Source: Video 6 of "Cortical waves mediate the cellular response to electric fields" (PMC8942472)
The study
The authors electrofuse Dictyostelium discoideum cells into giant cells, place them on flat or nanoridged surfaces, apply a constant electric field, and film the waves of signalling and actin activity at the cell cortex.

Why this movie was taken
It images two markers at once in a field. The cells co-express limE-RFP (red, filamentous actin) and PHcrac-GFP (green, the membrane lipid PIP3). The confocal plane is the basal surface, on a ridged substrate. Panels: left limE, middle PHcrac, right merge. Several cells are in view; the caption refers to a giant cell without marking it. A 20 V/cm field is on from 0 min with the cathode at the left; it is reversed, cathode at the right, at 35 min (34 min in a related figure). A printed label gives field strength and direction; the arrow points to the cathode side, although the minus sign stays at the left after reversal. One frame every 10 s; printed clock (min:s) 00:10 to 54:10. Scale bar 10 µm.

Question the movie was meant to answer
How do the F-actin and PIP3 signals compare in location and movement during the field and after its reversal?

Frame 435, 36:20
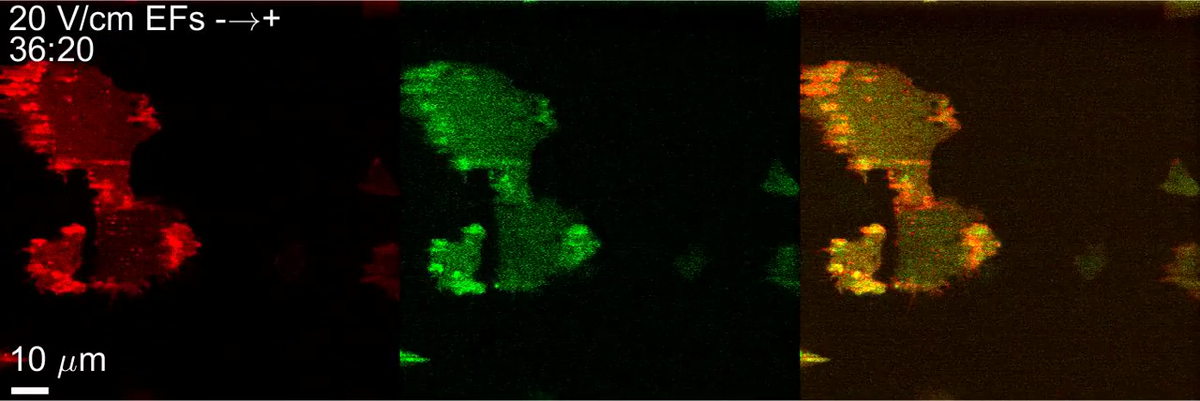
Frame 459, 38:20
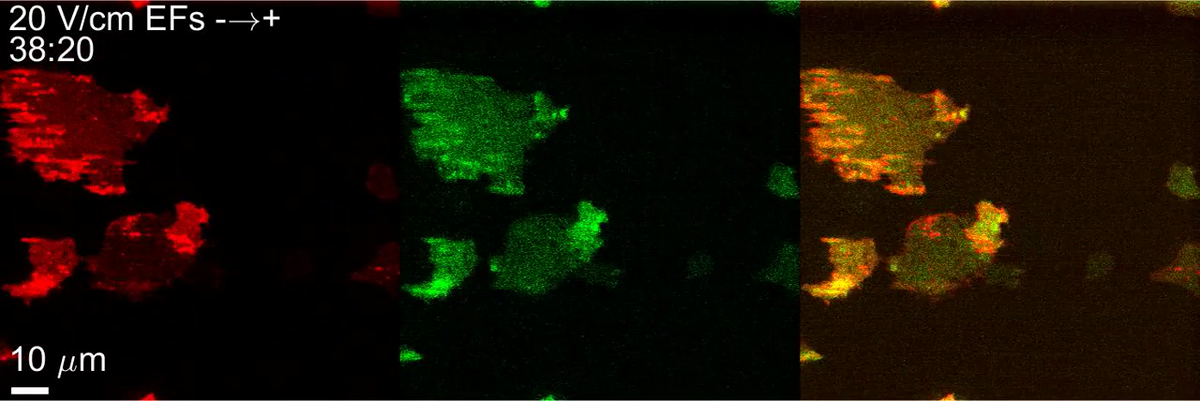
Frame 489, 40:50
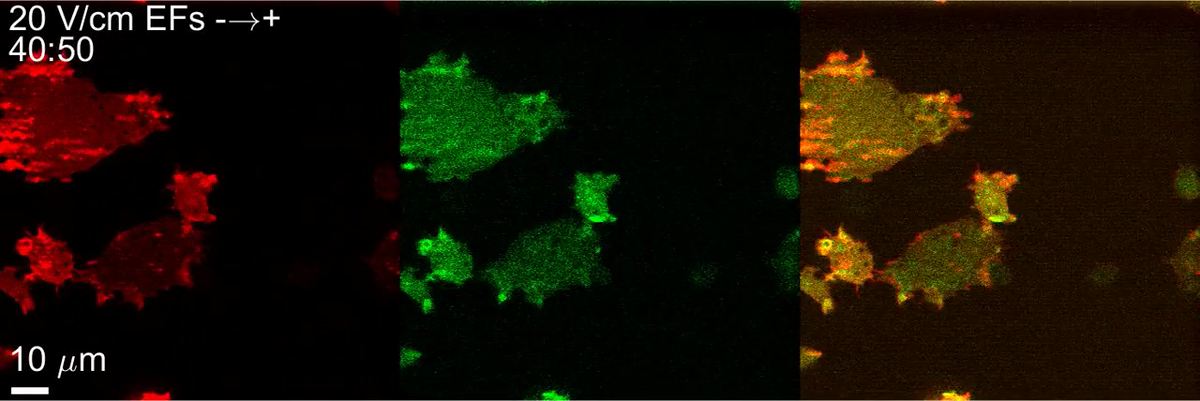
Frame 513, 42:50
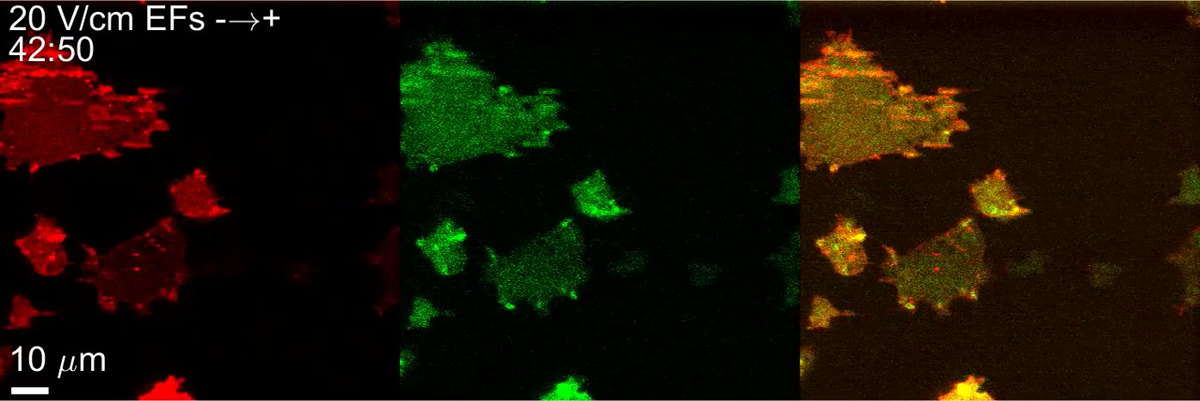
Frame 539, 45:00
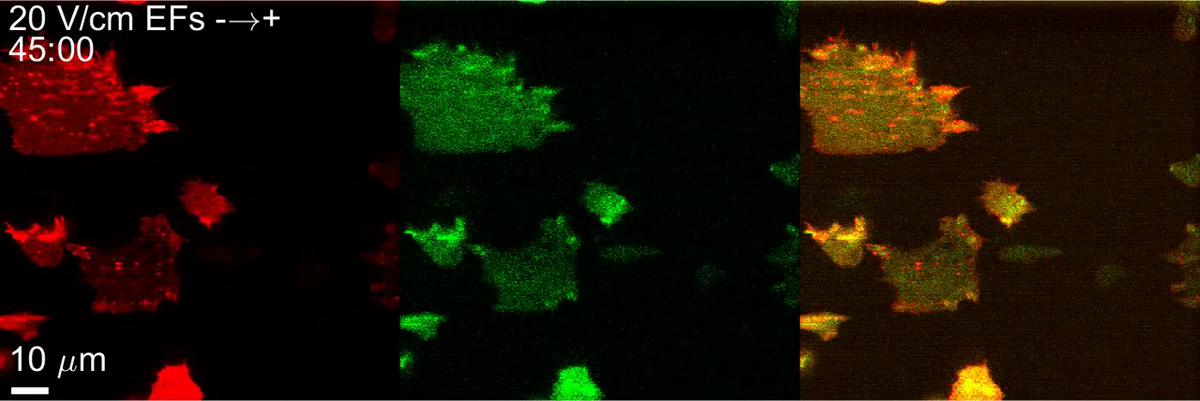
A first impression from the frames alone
The new front starts as clustered knobs and takes on ridge-aligned streaks only as the cell commits. Seen: from 36:20 to about 41:50 activity on the new shoulder is a compact cluster of actin knobs and short spikes, while the old front still fires in long ridge-aligned streaks. Streaks run back from the new tip at about 42:50 to 44:10 and again from 45:30. By 47:30 they fill the whole cathode-facing side, and only then does the old side withdraw decisively. Inference: edge protrusion and basal ridge-guided waves may be separable states, with commitment requiring edge activity to recruit the basal, ridge-coupled wave system. Alternatively, the early shoulder is simply poorly attached to the ridges.

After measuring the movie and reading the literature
New cell front is knobby before becoming streaky
When the electric field was flipped, the new front of one giant amoeba carried clumps of actin for about five minutes before streaks along the surface ridges dominated there, but the one other giant cell that could be compared had ridge-aligned texture at its new front within about a minute and a half, so the clumpy phase does not look like a required step in turning around.

Two tests that matter most come first. Whether the new edge was attached to the ridges cannot be tested, since Video 6 has no z-stack. Whether the cell commits only after streaks appear cannot be tested either, because the frame edge cuts off the old side from about 34:20 to 46:50, and the part cut off was already shrinking by 43-45 min.

After the field was reversed, the giant cell in Video 6 built a small shoulder facing the new cathode. The first reader saw clumped knobs there while the old front kept firing ridge-aligned streaks, and proposed that turning requires the new edge to recruit the ridge-coupled wave system.

The difference in texture is real in this one cell. From 37 to 42 min the new end scores 0.24 on ridge alignment and the old front 0.48; the new end reaches 0.40 by 42-46 min and 0.57 after 46. Both markers show the dip, and it survives changes in band width and smoothing. A flat-surface cell scores zero, and a spinning disk was used, so raster streaking is not the cause.

The sequence is less clean than described. The new end was about as aligned as the old front for the first 2.5 min and only then fell; a streak is visible there at 36:20-37:00. The same end was equally disordered for much of the first 13 min, when it faced the anode. Brightness jumps at reversal, so focus or exposure changed.

In Video 9, the only other cell that can be compared, the new front is aligned within 1.3-2 min and stays so, long before the cell travels. This speaks against a required knobby phase, with limits: early activity there is sparse, its focus seems to change at reversal, and it is one cell.

The most likely account, at even odds, is that one optical slice contains two structures the authors already distinguish, stripe-like basal waves and cup-like dorsal ones. The shoulder shows dark cup-like holes, and streaks form behind knobs that remain; the dorsal plane in Video 12 shows no alignment. Against it, basal knobs in Video 9 were not clearly linked to dorsal cups, and shoulder brightness reached core level before alignment rose. Cup identity and attachment are inferred.

The paper shows this movie in Figure 1-supplement 1 without stills between 34 and 43 min, and reports early waves at new fronts and faster basal than dorsal reorientation. What is left is an unreported detail of one cell.

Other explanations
1. Separable states, with turning requiring recruitment of the basal wave system (first reader): about 8%. For: alignment rises from 0.24 to 0.57 as the cell turns (1 of 1 event in Video 6). Against: no such phase in 1 of 1 other cell; S in Video 6 is high before it falls; the old side is leaving the crop edge before the front fills. One event cannot show dependence.
2. Shoulder poorly attached to the ridges: overlaps the preferred explanation and is included in its 50%; untested, and the brightness timing above counts partly against it.
3. Focus/exposure change at reversal, or tip geometry: about 25%. For: 1.65-fold (red) and 1.9-fold (green) brightness step at frames 411-413; narrow spiky edges have boundaries in all directions. Against as sole cause: the old front keeps S about 0.48 in the same frames and the dip begins about 2.5 min later.
4. Chance fluctuation of a variable end: about 17%. For: the same end had S 0.22 at 1.5-13 min while facing the anode and crossed 0.45 many times.

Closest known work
PMC8942472 (opened; source paper, nearest): same two activity types, cup-like dorsal and stripe-like basal, with different response times within one cell. Differs: it finds basal waves respond faster than dorsal, the opposite order, and does not describe front texture. Left as new: only the knob-to-streak order at one cell's new front.
PMC9092214 (opened, passages only): HL60 cells on ridges under field reversal; new actin patches nucleate on the new cathode side, isolated from the old front, then form the front. Differs: cell type; no knob-to-streak change in the passages read.
PMC7616836 (not opened; abstract seen): stalled-wave model of macropinocytic cups in Dictyostelium.
PMC7425996 (not opened; abstract seen): cell-substrate adhesion promotes Scar/WAVE phosphorylation and controls pseudopod lifetime; no fields or ridges.

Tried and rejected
A first texture script failed on an array-size mismatch, and a first Video 9/12 script returned no output; both were rerun (19, 27). Asking whether knobs in Video 9 sit under dorsal cups gave a difference of only -0.035, in 57% of frames, which counts against the cup reading. Streak-length and deep-activity measures follow the same trend but depend on a brightness threshold, so S was preferred. Centroid velocity, the suggested check, is unusable from 34:20 to 46:50 because the frame cuts the cell. Video 8 was viewed for front formation at field onset, but streaks are present from the start and there is no reversal. Z-stack or TIRF checks cannot be run on these files.

